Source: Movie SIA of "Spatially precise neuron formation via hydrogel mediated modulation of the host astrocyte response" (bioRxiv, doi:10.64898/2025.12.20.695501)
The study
The authors deliver the transcription factor SOX2 to astrocytes with an adeno-associated viral vector (AAV), in culture and in mouse brain with an injectable hydrogel, and test whether this changes the cells' identity.

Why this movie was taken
It is the SOX2 condition of a live-imaging comparison; a separate movie shows the control vector carrying mCherry alone. Primary astrocytes from the cortex of postnatal day 1.5-2 Swiss mice received AAV-DJ gfaABC1D-SOX2-mCherry (astrocyte-targeted promoter). The protocol changes to progenitor medium with N2, B27, bFGF and EGF one day later. Single panel: grey transmitted-light image with orange-red overlay, presumably mCherry, the vector tag. IncuCyte imaging; the text says every 4 h for 7 days after transduction, but no clock is printed and the exact start and frame interval of this file are unsure. Scale bar 300 µm; printed field 1.70 x 1.27 mm.

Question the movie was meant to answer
How do cell coverage, cell appearance and the red signal behave over time in cultures given the SOX2 vector?

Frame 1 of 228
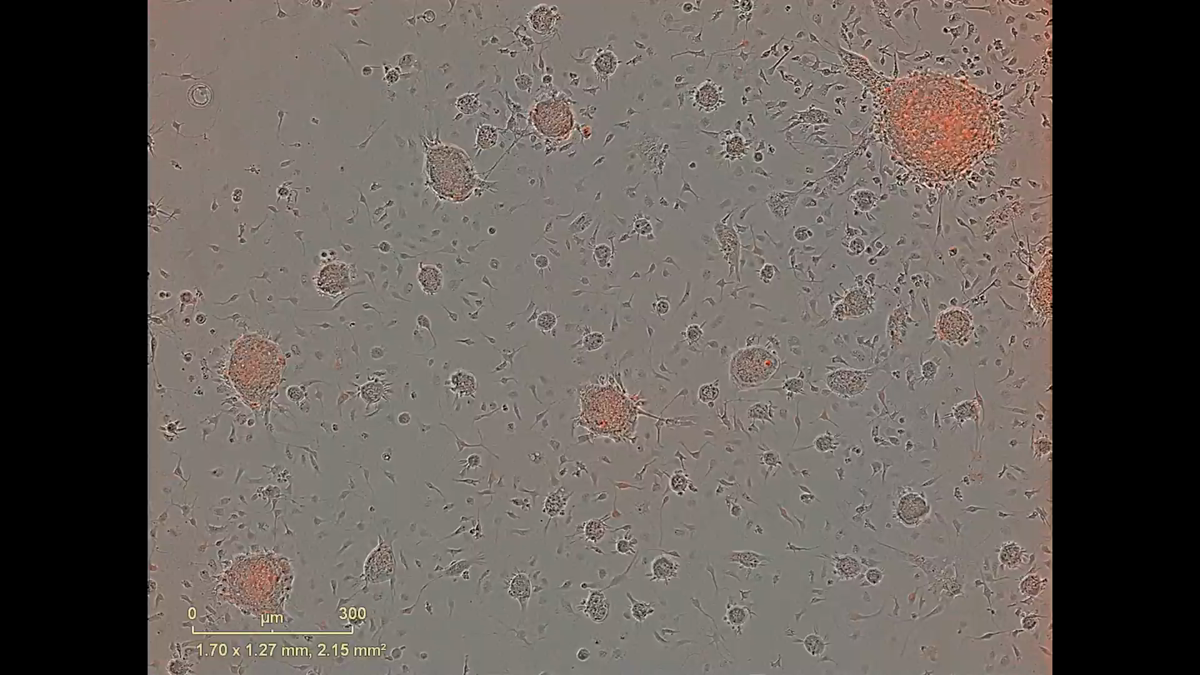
Cortical astrocytes from newborn mice normally spread flat, adhere to the dish and touch one another until they form a near-continuous sheet. Such cultures usually also carry some microglia, oligodendrocyte precursors and residual progenitors. Here AAV-DJ delivers SOX2 under gfaABC1D, a promoter favouring astrocytes. SOX2 helps maintain neural stem cells, so forced expression may loosen astrocyte identity, while bFGF and EGF in the progenitor medium independently favour proliferation and sphere growth. The movie probes whether cells spread, divide, aggregate or die, and how the presumed mCherry tag follows.

The culture is already far from a flat sheet. Small cells, many bipolar or with short processes, lie scattered over largely bare substrate, and many others are packed into compact, rounded clusters, from about 50 µm to over 200 µm across. Cells fringe these clusters, and strands of cells connect the largest to its surroundings, so the clusters are probably attached, with cells moving in or out. mCherry is strongest in the larger clusters and faint or absent in most single cells. This could mean more expression there, but stacked cells and autofluorescence also add signal, and the glow along the field edges is background. Because clusters precede the first frame, their origin, by aggregation or clonal growth, and any role of SOX2 remain open.

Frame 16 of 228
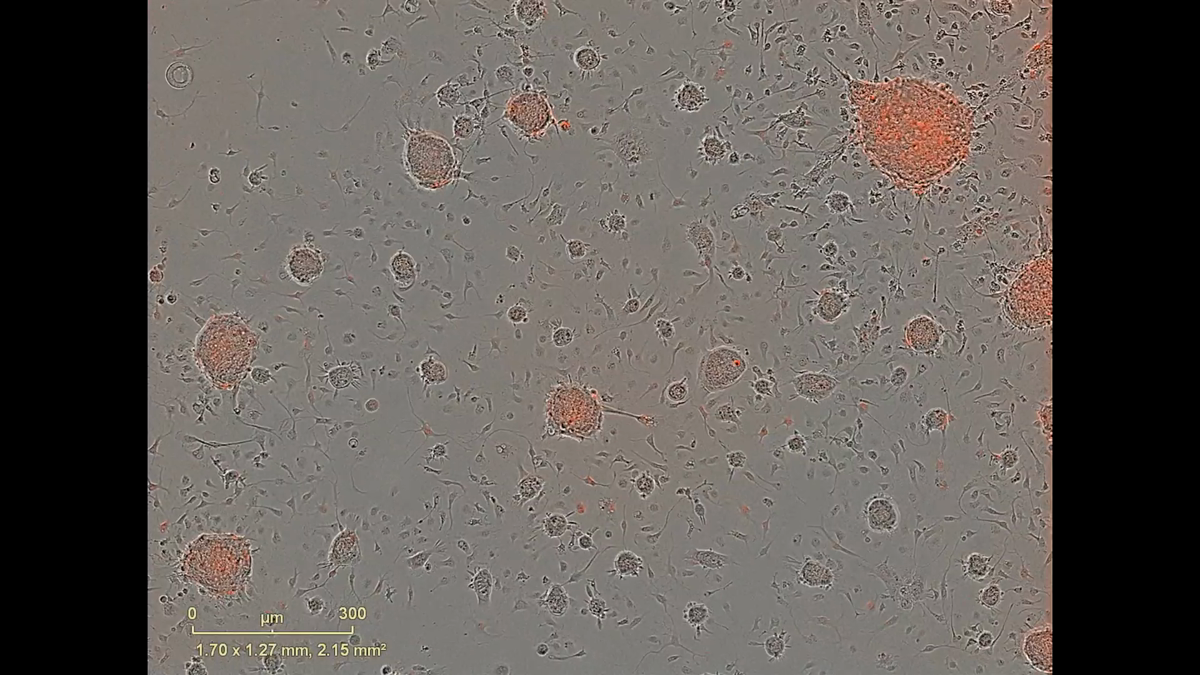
The largest cluster is drawing its neighbours in and compacting. The broad strand of cells running from its upper-left side shortens into a cone that merges with the cluster, leaving a teardrop outline, while the strand below thins and partly breaks up. Cells in the strand probably contract and crawl inward because cell-cell adhesion outcompetes their hold on the substrate. This supports the earlier idea of attached clusters exchanging cells, here inward, so aggregation contributes at least to this one. Its main body stays about 230 µm wide, so growth by division is not evident. The central cluster's loose fringe on one side likewise resolves into a straight process reaching an mCherry-positive cell.

mCherry brightens in several clusters and a few scattered cells at the first image step, then partly fades again at the second. The label follows the sharpness of the transmitted-light image, so focus explains this better than accumulating expression. Most single cells remain dim and open substrate is still widespread. Clusters entering at the right edge reflect field drift, not growth.

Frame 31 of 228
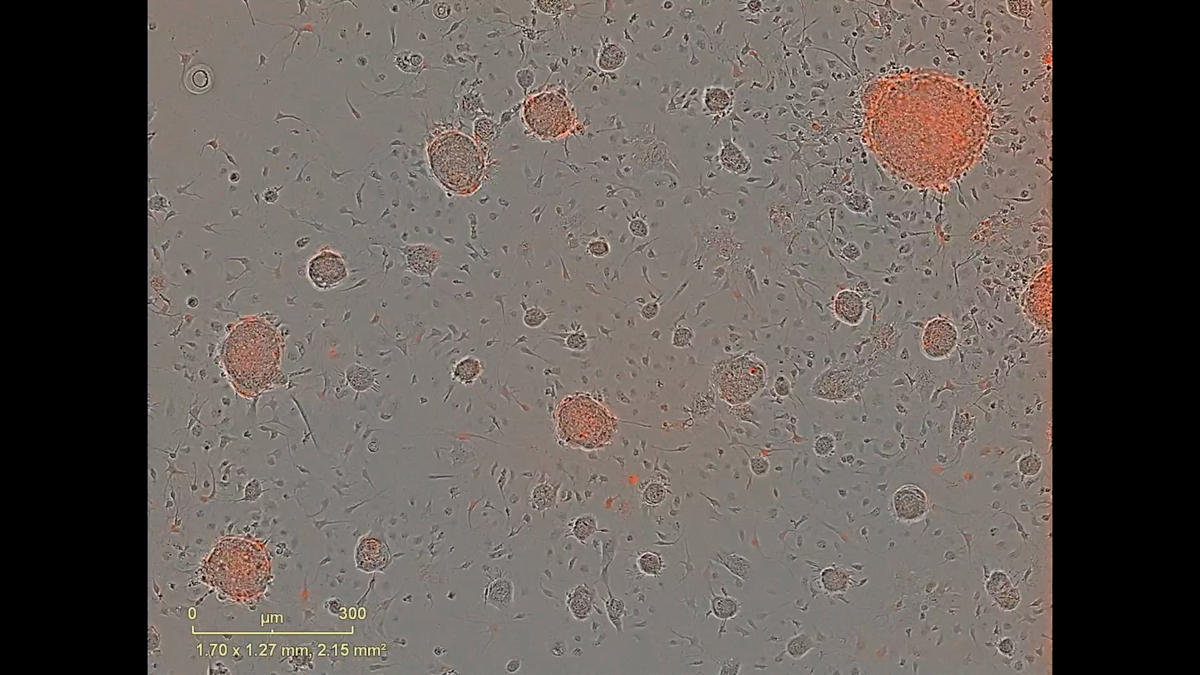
The largest cluster finishes absorbing the strand it was reeling in: the teardrop's tip shortens steadily into the body, leaving a nearly round mass about 240 µm wide with a well-defined rim. This is what a cohesive aggregate does when cell-cell adhesion and cortical tension minimise its free surface. The slight widening could reflect incorporated cells as well as division, which these frames cannot separate.

Smaller clusters diverge. Some become rounder and smoother-edged, such as the two below the largest one. Others between them and the centre lose their compact outline and spread into loose, flat patches, and the central cluster's neighbour with the bright mCherry spot becomes ragged and lower in contrast. In these, cell-substrate adhesion probably wins, so aggregation is not one-way; cell death or partial detachment could contribute.

mCherry becomes visible in more scattered single cells and along several cluster rims, consistent with continued vector expression, though sharper focus at the end may exaggerate it. Open substrate persists between clusters.

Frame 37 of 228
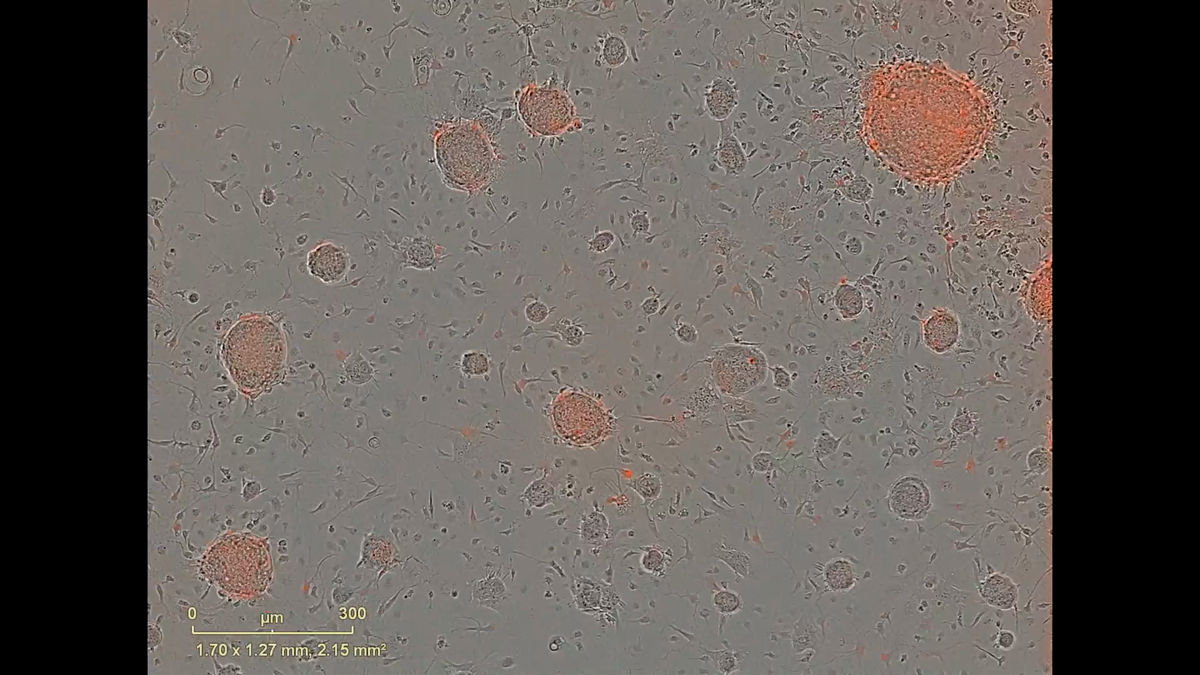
The scattered cells are highly motile, while small clusters continue to join. The culture looks unchanged until the last frame, when almost every single cell has a new position or shape at once. The file therefore probably holds each acquisition for several frames, so this is one real step, perhaps about 4 h.

Within it, two touching clusters near the lower right edge become a single mass, and a neighbouring pair near the bottom centre merges into one ragged clump. Two others, left of the largest cluster, are now joined by a narrow bridge of cells. Cohesion and crawling probably drive these fusions, so size can rise without division. Meanwhile, the low-contrast patch right of the spotted cluster spreads further into loose cells, supporting dispersal alongside aggregation.

The largest cluster stays about 240 µm wide. mCherry is slightly paler inside several large clusters but remains clear at rims and in scattered cells; a focus or display shift could explain this, so loss of expression cannot be inferred.

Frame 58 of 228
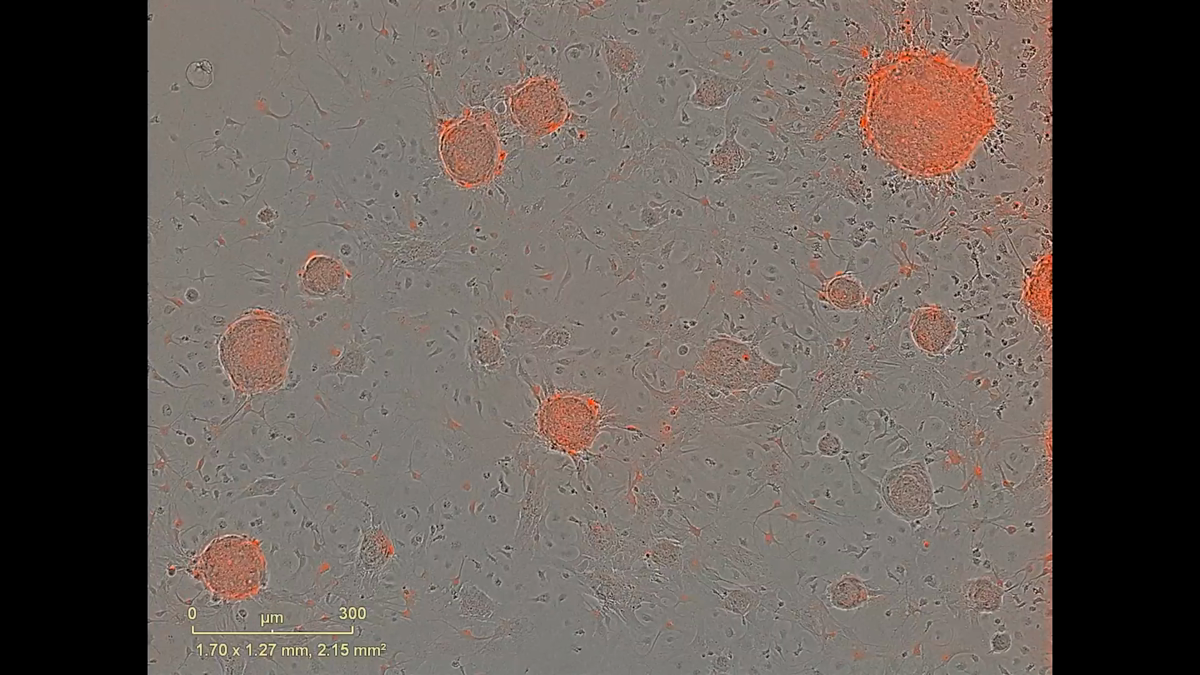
Many small, weakly labelled clusters are now settling onto the substrate and spreading, while the larger, mCherry-rich ones stay compact. Over several image steps, the ragged clump at bottom centre and its neighbours loosen into flat patches with fine processes, and small clusters left of the largest become angular, probably as cell-substrate traction overcomes cohesion. The spotted cluster absorbs the small one beside it and spreads into a pointed, flattened mass. The narrow bridge noted earlier has not led to fusion.

The largest cluster remains about 240 µm wide, but its edge and that of the central cluster sprout radial processes and elongated cells, suggesting outward migration or anchorage; direction is unclear.

mCherry rises stepwise in the large clusters and appears in more scattered cells, so the earlier paling was not lasting loss. Accumulating vector expression is likely, with focus and thickness contributing. Label and compactness broadly coincide, but cluster size confounds any SOX2 effect. Some dim small clusters also stay round.

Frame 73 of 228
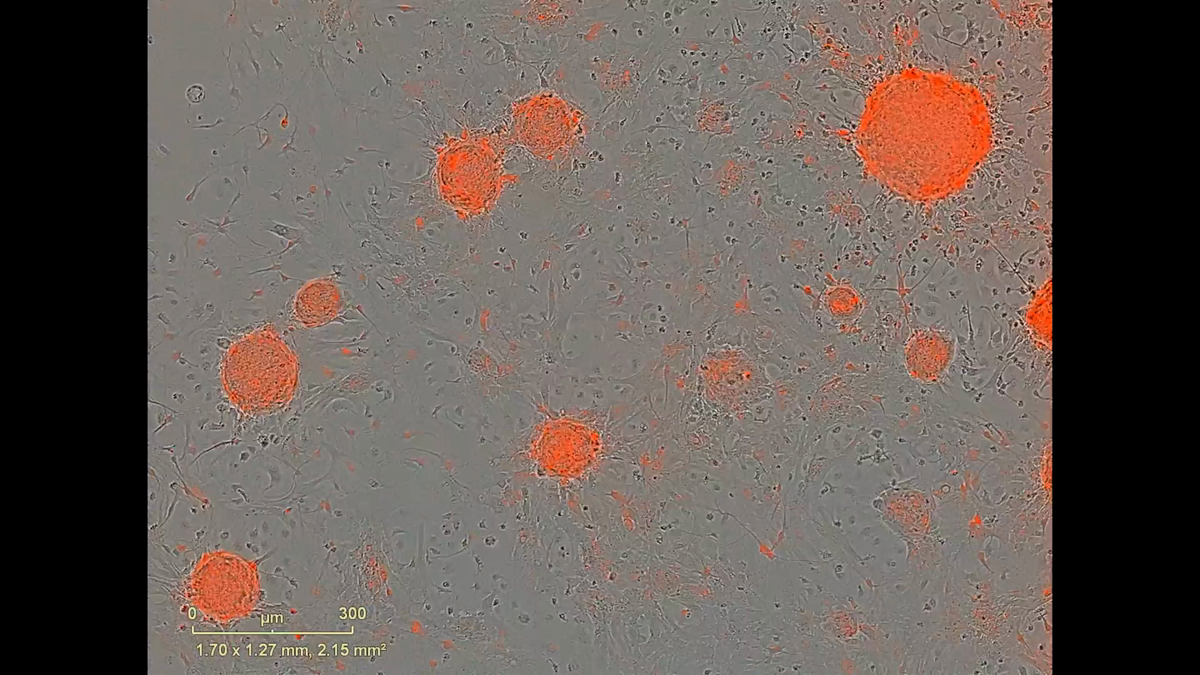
The clusters are accumulating mCherry without a matching increase in size. The largest fills in across its interior yet stays about 250 µm wide, and the smaller compact ones also brighten in steps. Rising vector expression per cell is the likeliest cause, because AAV-driven protein builds up over days. The flattening patches at the centre and below gain label too, so thickness alone cannot explain the rise, though changed display scaling or focus could exaggerate it. The tag does not directly show SOX2 level or altered identity.

The ground between clusters also starts to fill. Faint, streaky, very flat cells now surround the settled patches and reach into formerly clear substrate, probably by spreading out of those patches. Several small rounded clusters in the lower right flatten into ragged patches or are no longer recognisable, which fits this, though detachment is possible. The spotted cluster retracts its pointed end and regains a rounder outline, so its earlier spreading was partly reversible. Since weakly compact patches are now labelled, the link between label and compactness looks looser than noted earlier. At far left, two clusters draw closer early on but do not fuse, perhaps pulled by cells between them.

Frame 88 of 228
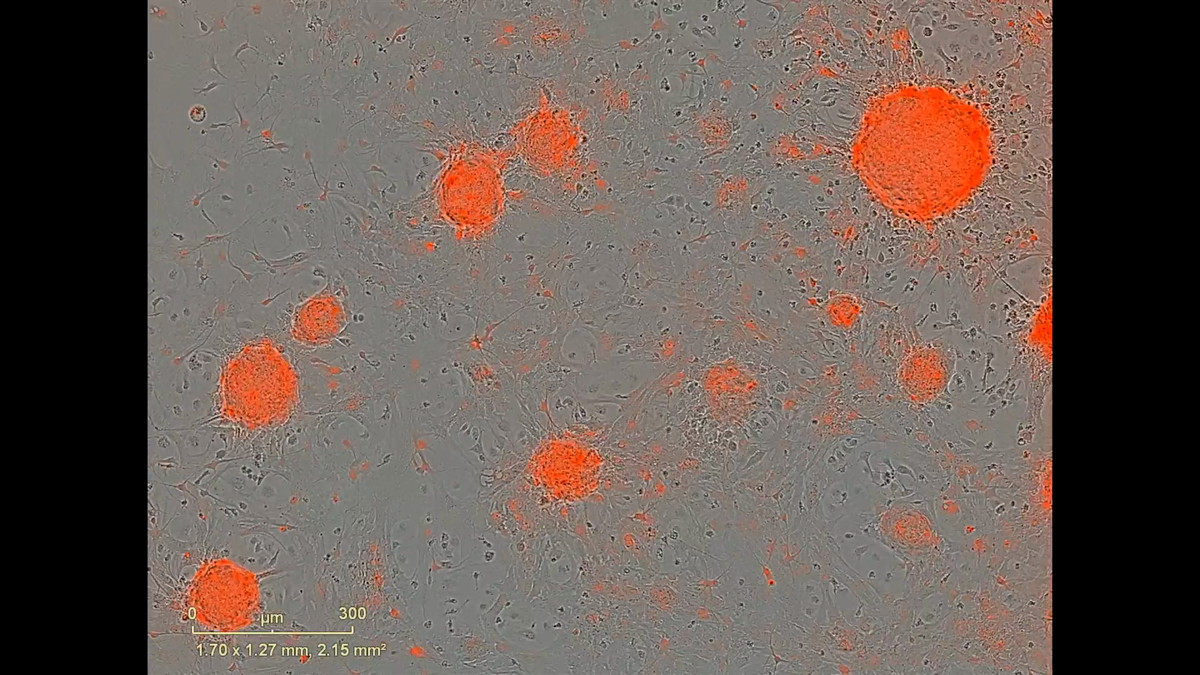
The medium-sized, mCherry-rich clusters are now starting to loosen at their edges, as the small dim ones did earlier. Over two image steps, the right member of the upper pair loses its smooth outline and becomes spiky, the central cluster sends out a wide skirt of radial processes and elongated cells, and the smaller cluster below the largest becomes ragged. Rim cells are probably gaining traction on the substrate and pulling or crawling outward, though still images at this interval cannot exclude inward movement. Strong label therefore does not keep a cluster compact, further weakening that link. The largest cluster barely widens, at roughly 255 µm, but processes radiate more densely from its upper rim.

Behaviour remains mixed: the angular patch at lower right rounds into an oval, and the long thin processes of a cell between the two small clusters withdraw or break.

More scattered cells and fringe cells carry visible mCherry, consistent with continuing expression or labelled cells leaving clusters. The largest cluster's signal is near display saturation, so further rises there would be hidden.

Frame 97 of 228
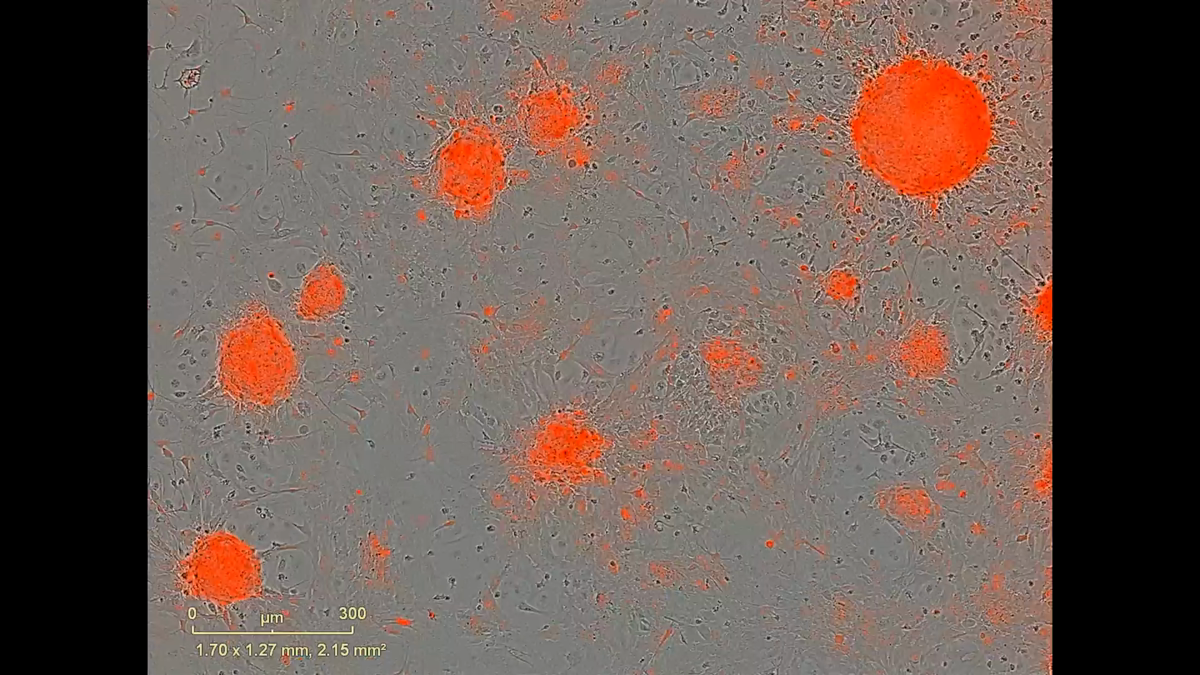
The culture keeps exchanging cells between compact clusters and a spreading, mobile population, and flat cells keep filling the ground between them. Clear substrate shrinks further, including at upper left, although the cover is still patchy and very thin. The central cluster continues to loosen, its body turning irregular above labelled flat cells, and the medium cluster below the largest one loses its crisp edge; rim traction probably still outweighs cohesion there. The far-left pair stays cohesive but becomes egg-shaped, each with a tapered upper end, as if locally pulled by attached cells. The largest cluster stays round and about 260 µm wide.

Single cells remodel within one or two image steps. A stellate mCherry-positive cell between the upper pair and the central cluster appears to withdraw its long processes and shift slightly, and a rounded cell at upper left becomes spiky, which could mean attachment or early death.

mCherry rises by roughly a fifth to a quarter in most medium clusters, nearly all of it at the first image step, and the labelled area between clusters grows too. Continued vector expression is likely, though that image is also sharper. The largest cluster's lost interior texture probably reflects display saturation or focus, so it is not evidence of new structure.

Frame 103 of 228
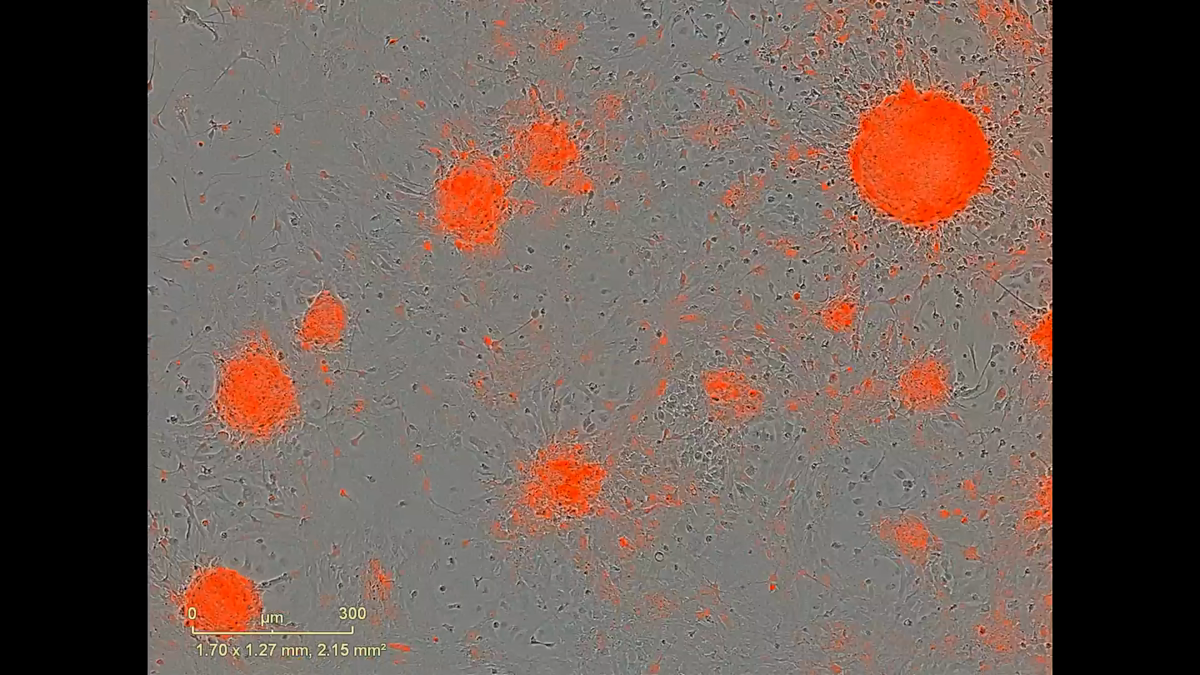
The medium clusters continue to loosen at their rims while their dense cores persist. The left member of the upper pair loses more of its firm edge, and elongated cells and processes now fan out from its upper-left side. The central cluster's core looks more irregular above a skirt of labelled cells, and the larger far-left cluster frays at its tapered top. Rim cells are probably gripping the substrate and crawling or pulling outward, though recruitment could look similar. All this appears in one image step, after several unchanged frames; the clusters' shared displacement is field shift, not migration.

The largest cluster stays near 260 µm wide but gains a small mCherry-positive bump on its upper rim, perhaps cells joining or leaving. Single cells remodel again: one near the right-edge cluster now has a long, straight process. The spiky cell at upper left is no longer recognisable, so attachment, movement and death remain possible.

mCherry shows no clear overall rise, and slightly paler small clusters may reflect thinning or focus.

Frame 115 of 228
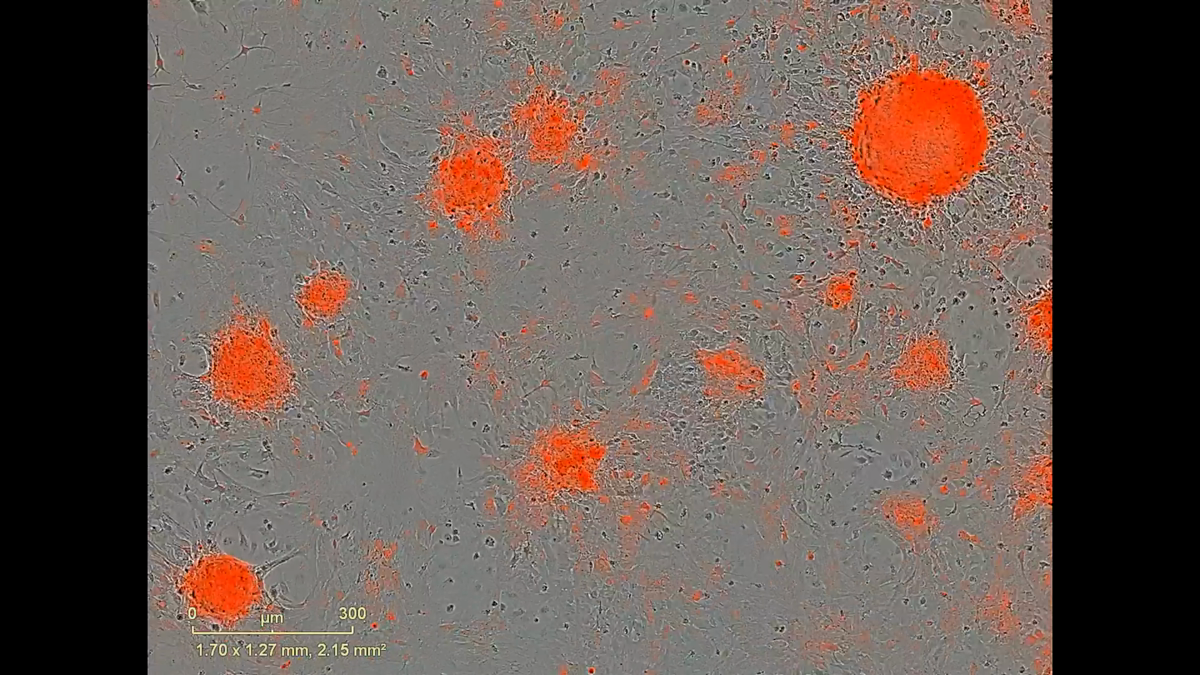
The clusters keep loosening at their rims, and the far-left pair, which had mostly stayed cohesive, now joins in. In two image steps the smaller member trades its smooth oval for a spiky outline, and the larger one sprouts radial cells around more of its edge. On its left flank a smooth, rounded area with a crisp curved border, first two-lobed and about 100 µm across, shrinks to one oval of about 60 µm. Nucleus-like bodies inside suggest a very flat cell or cells retracting, though a fluid-filled space is possible. The bottom-left cluster keeps a compact core while processes extend from its sides, so substrate attachment need not mean collapse.

At upper left, streaks of flat elongated cells now run outward from the upper pair over ground that had been mostly clear. Migration out of those clusters is probable, though local cells spreading would look similar.

The largest cluster stops widening, at about 255-260 µm. The bump on its upper rim narrows to a thin spike, so its cells were probably partly reabsorbed or crawled off. Its radial fringe persists.

Single cells still remodel quickly: the long process beside the right-edge cluster gives way to a branched network, which is then no longer recognisable. The patch right of centre becomes angular again. mCherry shows no clear overall rise, perhaps because expression is levelling, though saturation would hide gains in the largest cluster.

